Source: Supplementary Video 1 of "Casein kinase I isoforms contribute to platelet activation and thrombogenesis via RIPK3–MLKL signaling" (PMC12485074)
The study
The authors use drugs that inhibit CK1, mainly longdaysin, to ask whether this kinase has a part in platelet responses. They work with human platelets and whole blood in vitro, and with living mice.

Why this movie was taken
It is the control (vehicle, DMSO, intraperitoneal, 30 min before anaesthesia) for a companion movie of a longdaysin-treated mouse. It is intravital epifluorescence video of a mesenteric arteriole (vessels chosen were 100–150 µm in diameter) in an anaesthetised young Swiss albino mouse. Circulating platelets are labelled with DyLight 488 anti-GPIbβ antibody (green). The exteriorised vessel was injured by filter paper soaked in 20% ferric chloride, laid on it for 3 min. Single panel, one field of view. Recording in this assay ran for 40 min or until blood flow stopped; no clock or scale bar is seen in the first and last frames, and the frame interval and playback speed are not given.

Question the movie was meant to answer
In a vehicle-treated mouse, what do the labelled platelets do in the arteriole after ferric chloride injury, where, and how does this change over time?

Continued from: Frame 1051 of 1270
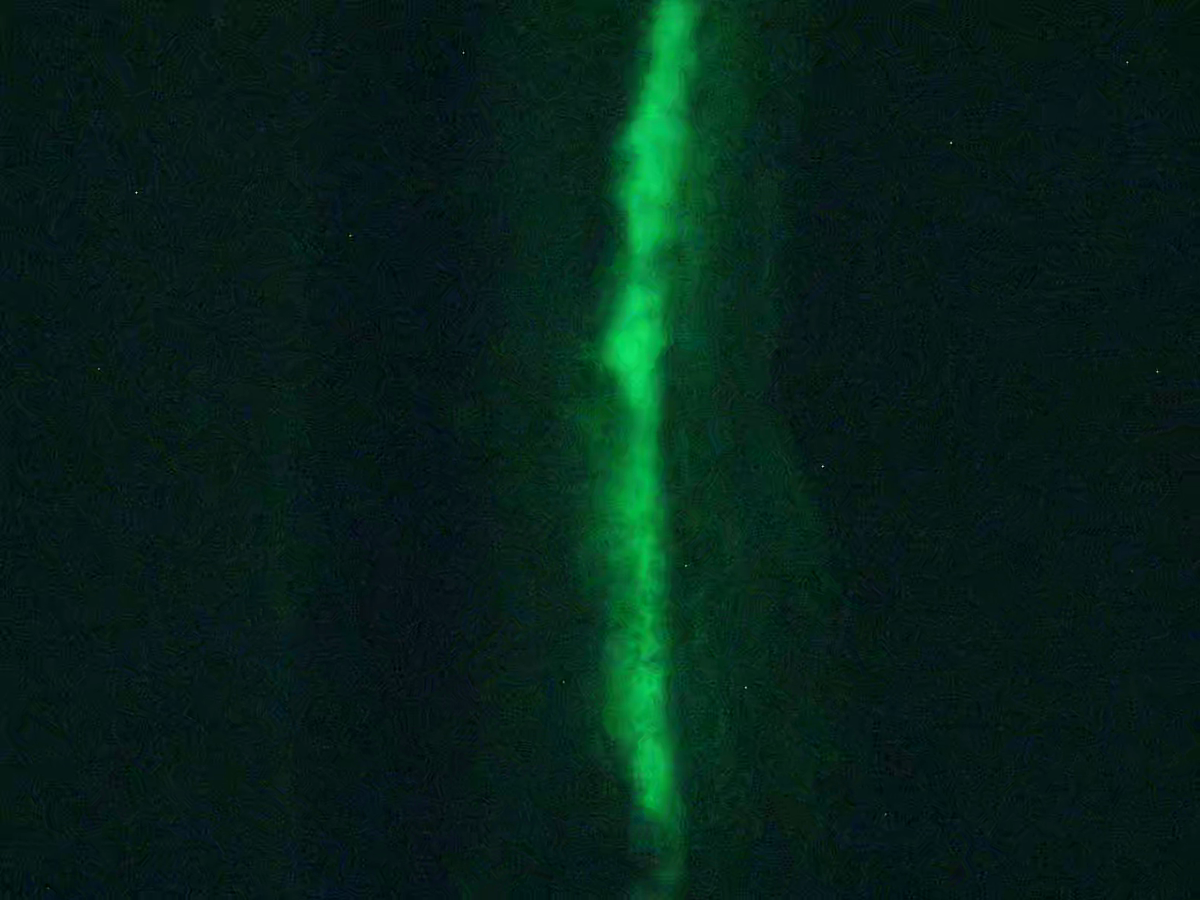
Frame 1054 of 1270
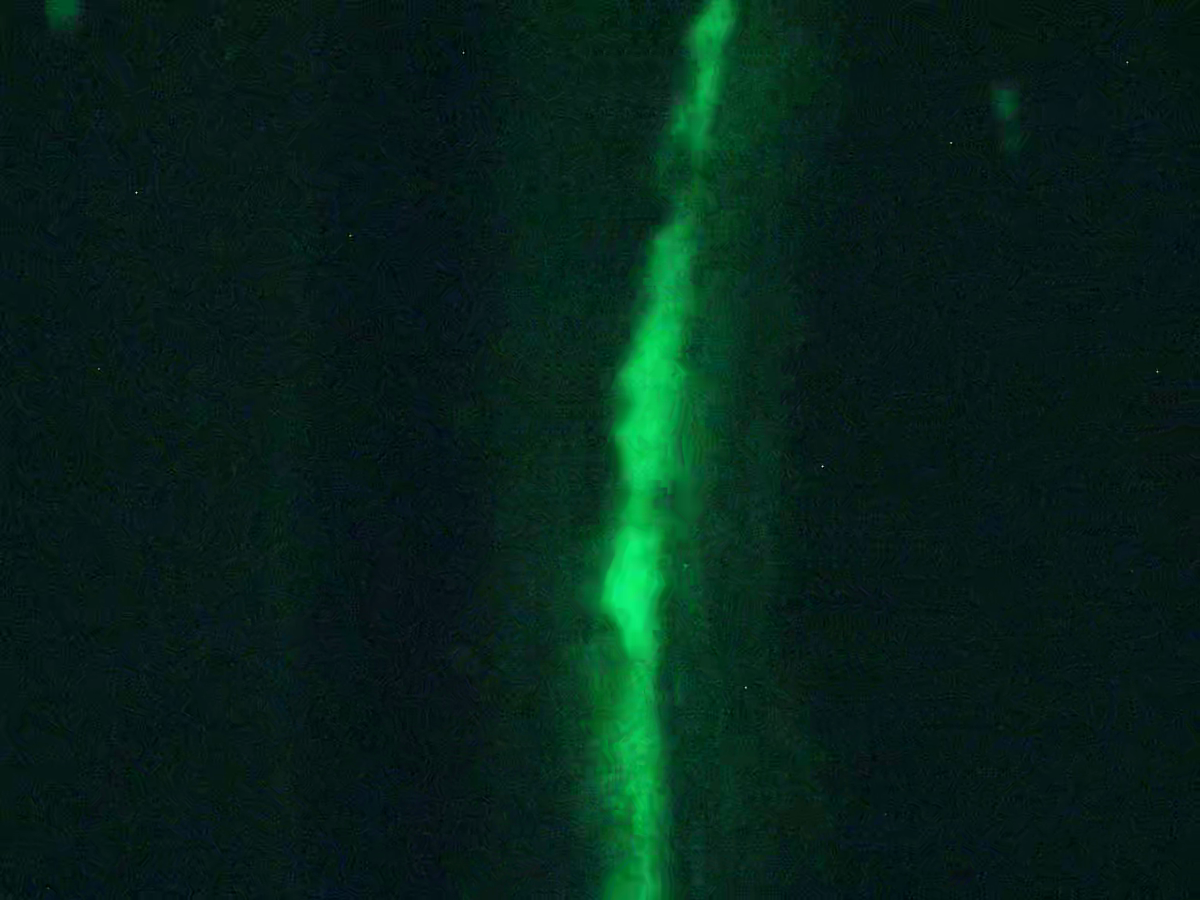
The platelets keep their thrombus intact while the tissue or field shifts along the vessel axis by about a quarter of the view. The dense knob, the column on one side of it and the slender core on the other all move together within two or three frames, with their order and spacing preserved. A torn-off embolus could also travel as a unit, but the two small labelled patches outside the vessel, seen in earlier slides, come into view with the stretch they flank, so the whole field has moved. The column's slightly slimmer outline probably reflects focus or compression rather than platelet loss.

The newly exposed stretch shows that platelets also accumulated farther along the vessel, in a narrower aggregate joined to the column only by faint material. So my description of one continuous thrombus applied only to the earlier view. When this stretch was glimpsed during the earlier slide, it held a single compact aggregate at about this place and only faint patches between it and the main chain. Platelets have therefore built it up while out of view, and the weak join probably lies where they were sparse from the start, although local shedding cannot be excluded. The tail has left the view, and the curved outer limit I tentatively took as wall is no longer clear, so occlusion remains unjudged.

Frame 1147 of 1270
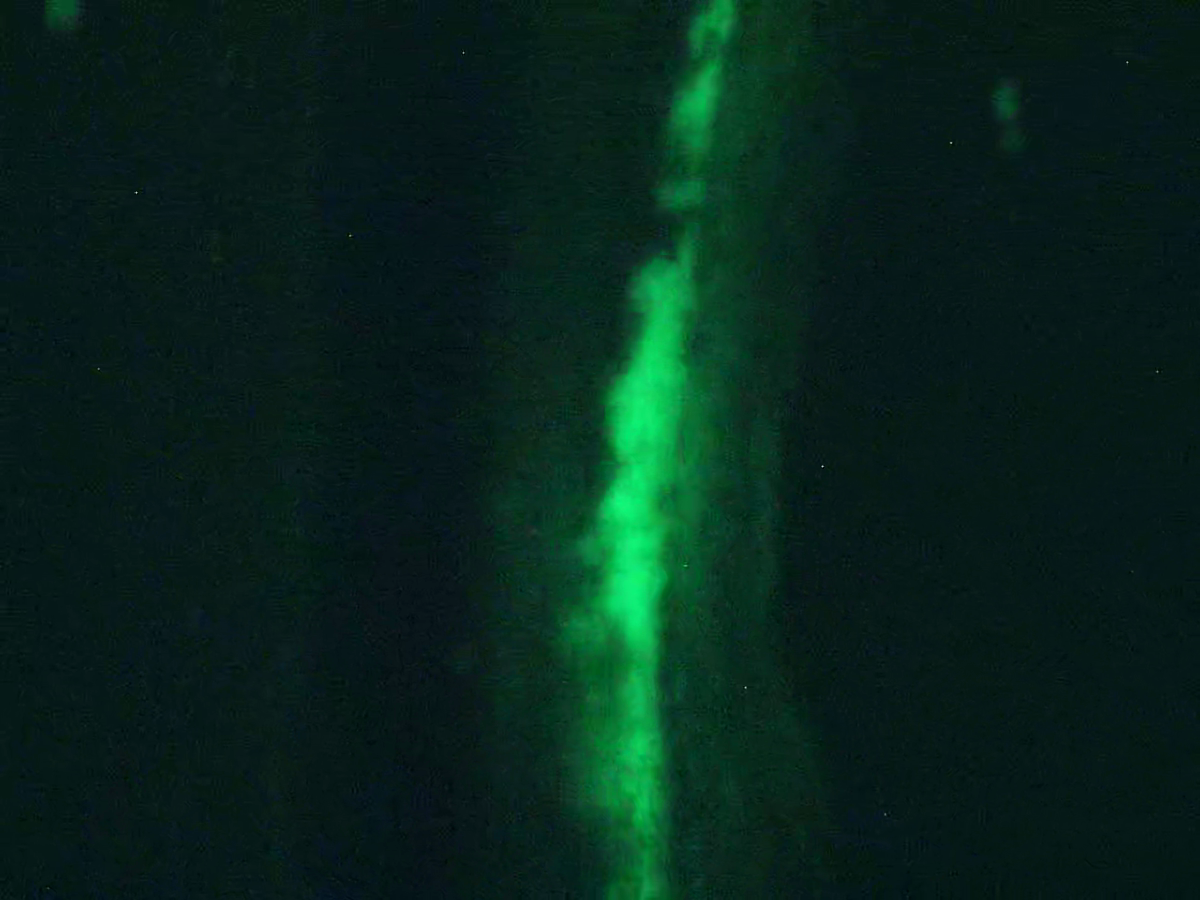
The platelets are again recruiting more than they lose along the main thrombus, welding the dense knob and the neighbouring column into one thick body. Labelled platelets first widen the knob, then bulge out as a ragged lobe that fills the waist between the two. A small clump also appears just beyond the knob and merges into its flank. The two patches outside the vessel stay put, so these are local gains rather than field movement.

Nearly all the growth is on one flank, while the opposite edge stays almost straight. That would fit anchorage along injured wall on the straight side, with fresh platelets captured from flow on the other through ADP- and thromboxane-activated αIIbβ3, but the wall itself is not resolved.

The weak join farther along does not close. The column's tapered end becomes blunt beside a thin strand, and a small patch brightens within the gap, so bridging there is still incomplete. A faint outer limit remains visible well beyond the straight edge, but it does not settle occlusion.

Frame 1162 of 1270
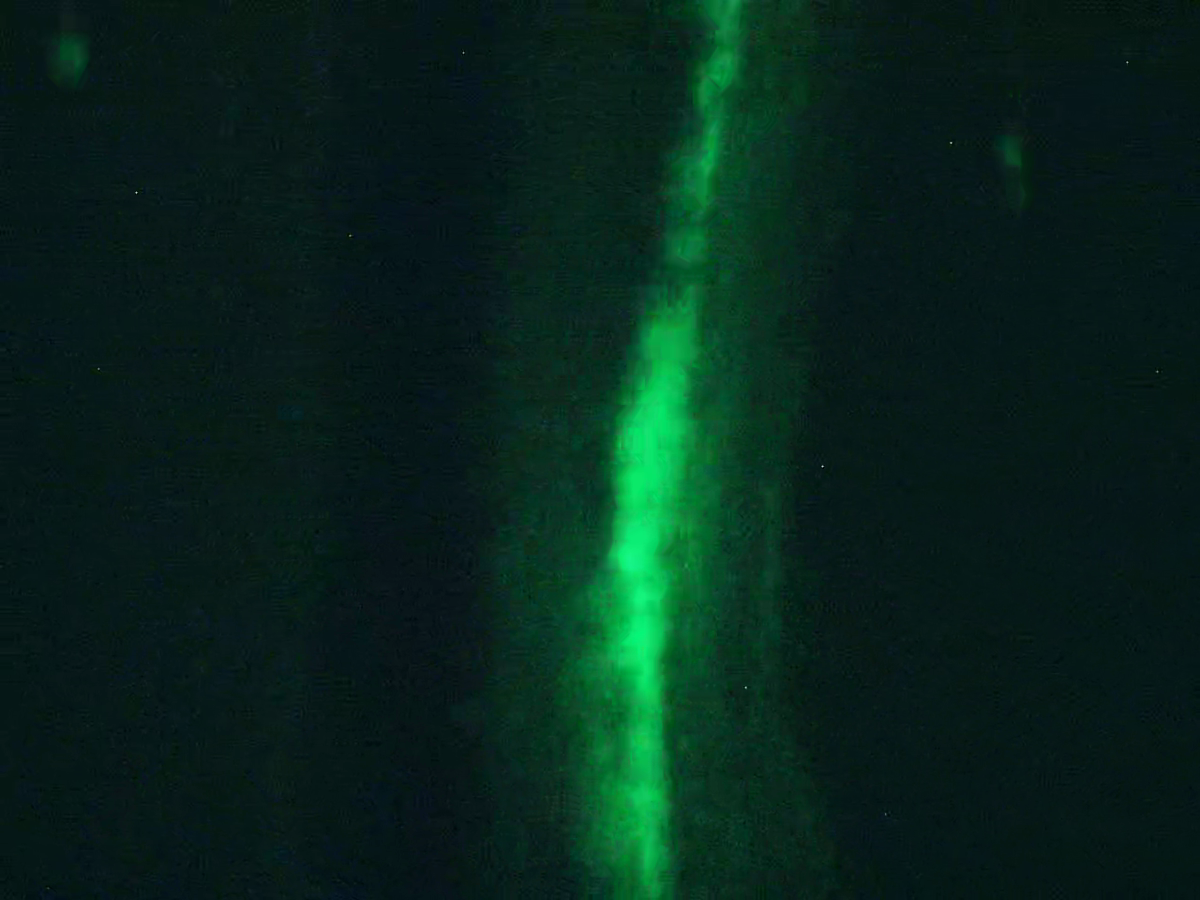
The platelets hold their thrombus together while the vessel slides back and forth along its axis, so this interval tests attachment and adds no clear growth. The main body and the broken chain beyond it shift one way, smear, overshoot the other way and return close to their earlier place. The two patches outside the vessel end displaced by about the same amount, so the tissue or stage moved, possibly through gut contraction or repositioning. No fragment is seen leaving, which fits strong αIIbβ3 bonds, probably reinforced by unlabelled fibrin.

The excursion shows that the aggregate beyond the weak join is a chain of small, separate clumps, so platelets adhere over a long stretch but have built far less there. The join now looks fainter and smoother after the smear, which does not show bridging.

Faint glow extends beyond both flanks. If it marks lumen, the straight edge is not the side wall, as I suggested, and the thrombus may sit on the near or far wall. Occlusion remains unjudged.

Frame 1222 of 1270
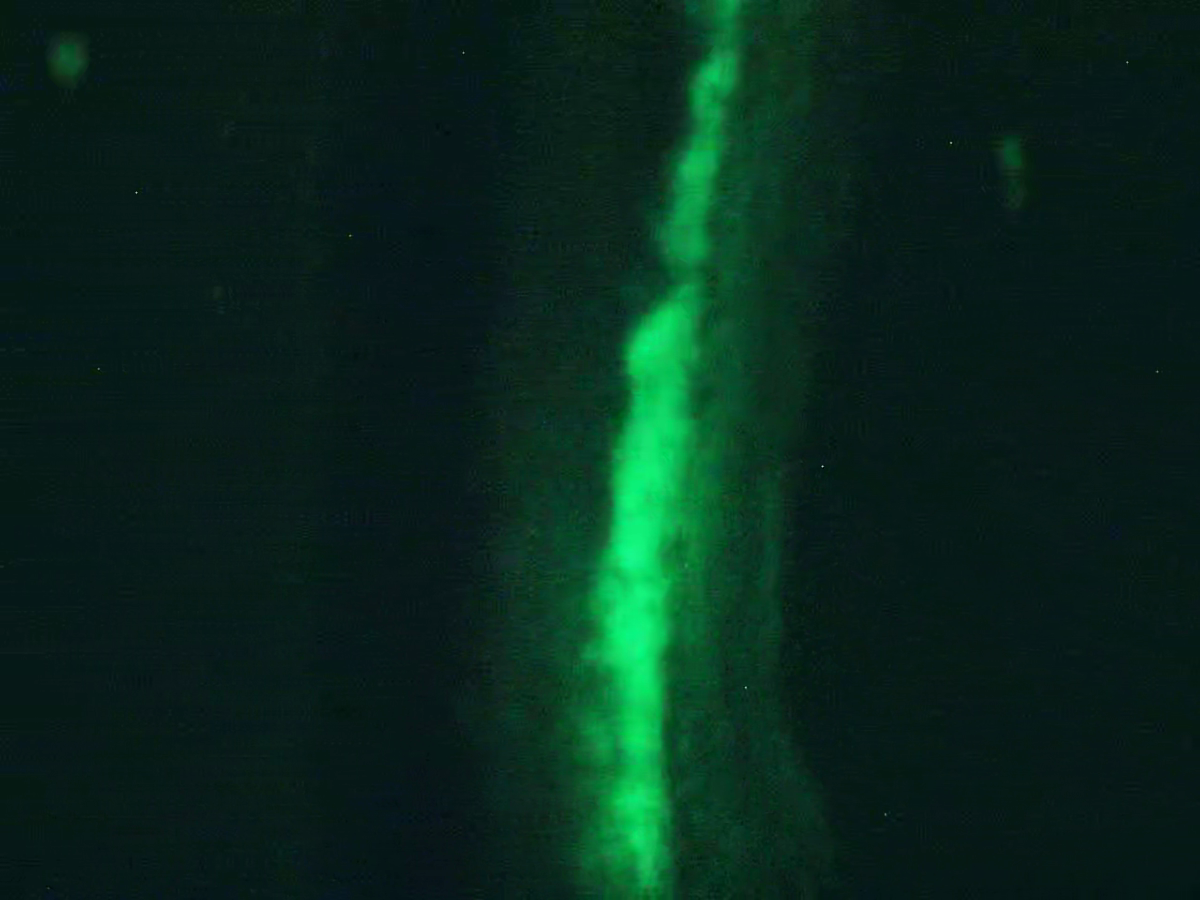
The platelets have returned to building the thrombus once the tissue has settled, and they are now adding to it on both sides of the weak join. The two patches outside the vessel stay put, so this is local gain. In the main body, a loose fringe on one flank gradually thickens into dense lobes, and late on the blunt end near the join swells into a rounded shoulder on that same flank. Platelets there are probably being caught from flow by ADP- and thromboxane-activated αIIbβ3.

Beyond the join, the separate clumps brighten, widen and merge into a nearly continuous column, so the sparse build-up I noted there was only an early stage. The body's tapered tip now reaches almost to this column, leaving a narrow notch, so bridging is advancing but incomplete.

The opposite edge stays comparatively straight, and faint streaked glow persists beyond it. That would fit remaining lumen, but out-of-focus platelets could also produce it, so occlusion is not shown.

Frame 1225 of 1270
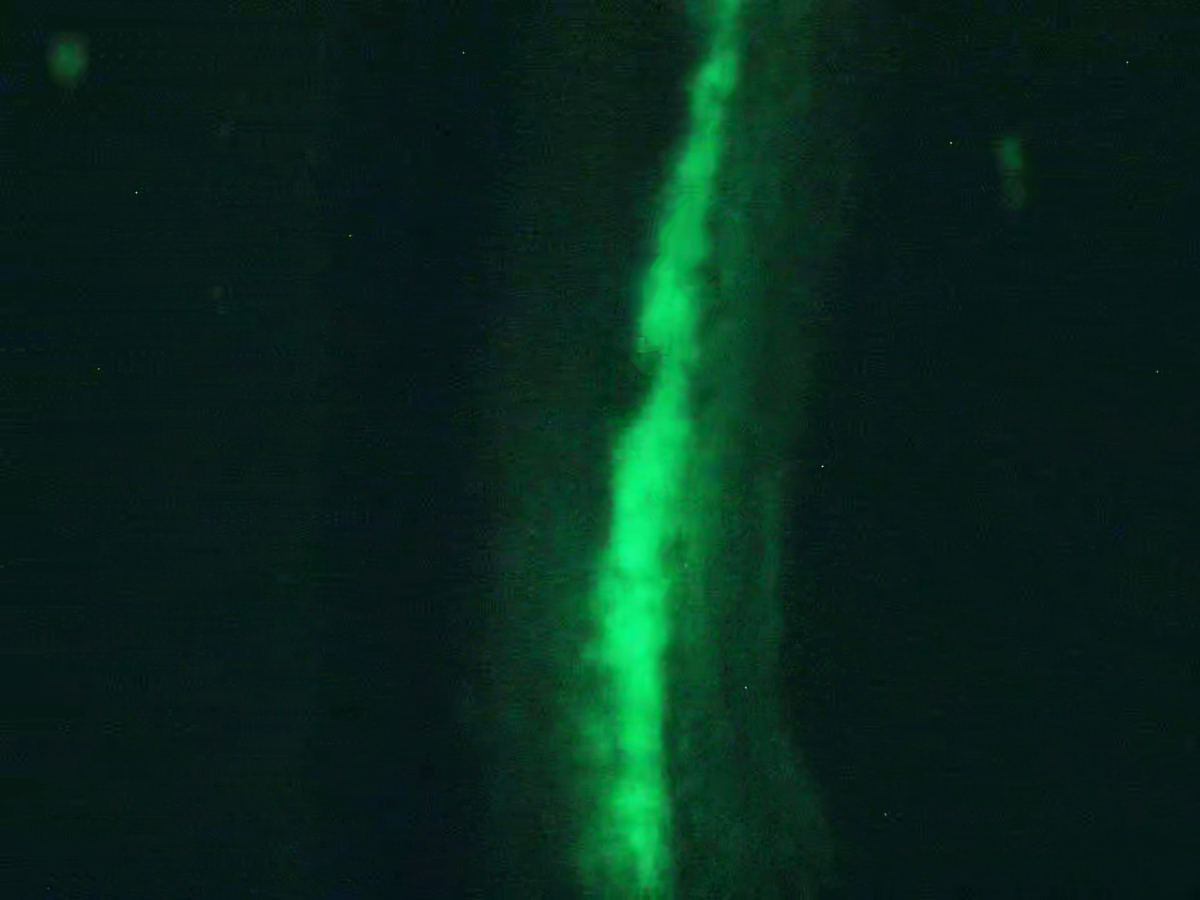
The thrombus abruptly rearranges around its weak join: within two or three frames the old break is occupied by platelets, while a new notch opens farther along the main body. The patches outside the vessel, the rest of the body and the far part of the column stay put, so neither whole-field movement nor a cut in the recording readily explains this. The column's blunt end and the body's tapered tip both end up displaced in the same direction by similar distances, about a tenth of the view's length, which would fit flow dragging a poorly anchored, deformable stretch along the vessel. Alternatively, platelets filled the old break while the rounded shoulder was lost.

The body does not thicken where the shoulder material would have been pushed, so some platelets may have been shed or packed more tightly, but no embolus is seen leaving. A bright bridge now persists along the straight edge, so the two parts look better joined there. The shoulder I read as building growth was evidently not stable. Occlusion is still not shown.

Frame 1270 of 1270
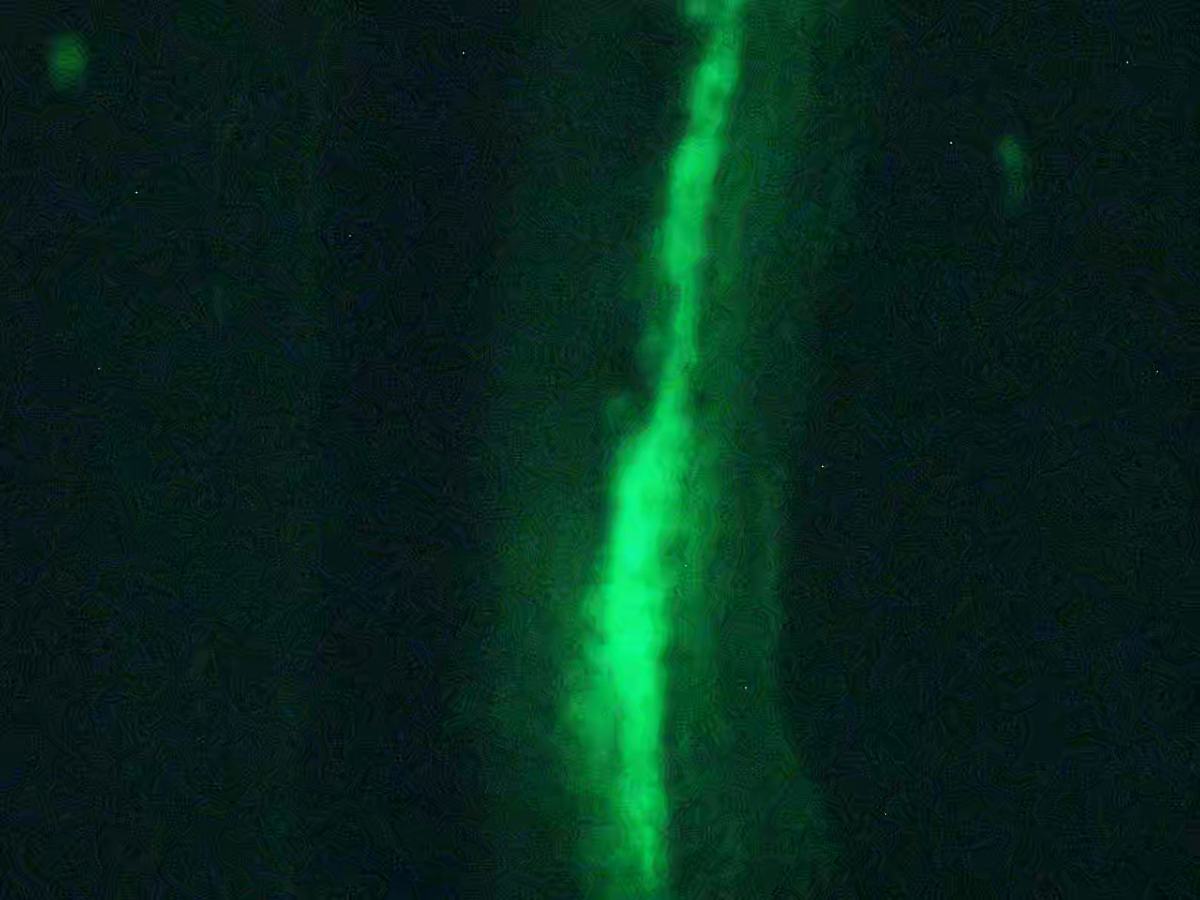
The platelets end the movie in a long, continuous thrombus that is still losing material at its weak stretch. The column's blunt end beside the notch holds at first, then loses its bright lobe within about eight frames. It leaves a slender strand and two faint remnants on the notched flank. The patches outside the vessel stay put and the background brightens slightly, so neither field movement nor dimming explains this. Loosely bound outer platelets have probably been sheared away from a firmer core held by αIIbβ3 and perhaps fibrin. The image refreshes during the change and no embolus is seen leaving, so a focus change remains possible.

I called the two parts better joined; the strand is unbroken, but the junction has become thinner. Meanwhile, the main body keeps its bulk, and its fringe on the same flank spreads farther along, consistent with continued capture.

In this vehicle-treated mouse, separate aggregates therefore grew, fused and were repeatedly remodelled along the vessel. The persistent side glow fits unfilled lumen, but the final frame cannot show whether flow stopped.

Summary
In this vehicle-treated mouse, platelets turned a wall injury into a long, attached thrombus. From other work, they tether through GPIb, activate through collagen and thrombin, recruit one another with ADP and thromboxane, and bond through αIIbβ3. The label shows only where platelets are. With no clock, times are frame numbers.

Until about frame 440, platelets formed at most small, brief patches, mostly in the dark space beside the strip from 232 on; one spot there was occupied more than once, and some apparent turnover at 250–265 was the view sliding. One clump appeared at about 445 and grew in place by 514, and several stood in broken rows by 637. The rows kept their arrangement through a slide before 667, showing firm attachment. They fused by 757 and formed a nearly continuous body by 919. Labelled area in this view roughly quadrupled between 640 and 1000, then levelled off to 1051. Afterwards, gain and loss ran together: the main body thickened by 1147, separate clumps beyond it merged by 1222, and the weak join rearranged at 1225 and thinned by 1270.

The spot in frame 1 and a fainter patch across the vessel are tissue landmarks: the pair returns with almost the same spacing at 655 and from 1054 on. The view slid along the vessel at about 34–43, 250–265, 652–667, 1054 and 1153–1162. The landmarks place frames 1–31 and 1162–1270 on nearly the same stretch, without evident thrombus at first and carrying thrombus at the end.

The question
The movie answers this partly. It shows clearly that platelets adhere, aggregate and build a persistent thrombus: only brief patches before about 440, growth at a fixed site from 445, separate aggregates at 637–667, fusion at 757–919, and thickening with local loss from 1051 to 1270. Growth runs along the vessel axis, within a wider glow that probably marks lumen, but the wall is not resolved, so which surface anchors it is unknown. Individual platelets and flow cannot be followed, so occlusion is not shown. Brightness steps at 133, 277, 337, 349–355, 640 and 760 affect the whole field and are not platelet events. Without a clock, onset and rate cannot be given in minutes, and one mouse alone cannot show any CK1 effect.

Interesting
First, the thrombus begins as spaced clumps that fuse lengthwise (637–919) and stays narrow. The next stretch does the same later: one compact aggregate and faint patches at 655, a column by 1222, with the weak join where platelets were sparse from the start. Injury may be patchy, with flow or shared agonists linking the sites. I am fairly sure of the pattern, but not of the cause. Labelling endothelium and exposed collagen, with confocal sections, would test it.

Second, a slender strand survives at the weak join while bulky outer material comes and goes (1222–1270). The jump at 1225 is confined to this join, so a cut in the recording is unlikely. This could be a tight core with a looser outer shell of less activated platelets, as described in laser-injured mesenteric veins [PMC8913794]; modelling links shell size to ADP [PMC13004377]. Confidence is moderate, because focus or compression could contribute. P-selectin and fibrin labels, with a P2Y12 blocker, would test it.

Third, small aggregates appear in the dark space across the strip (232–346, 421, and a round one from 595 that fades by 757) but no lasting thrombus forms there. It may be a companion vessel with a different response, or the same vessel's less injured side. Confidence is low. A plasma dye and flow imaging would identify the vessels.

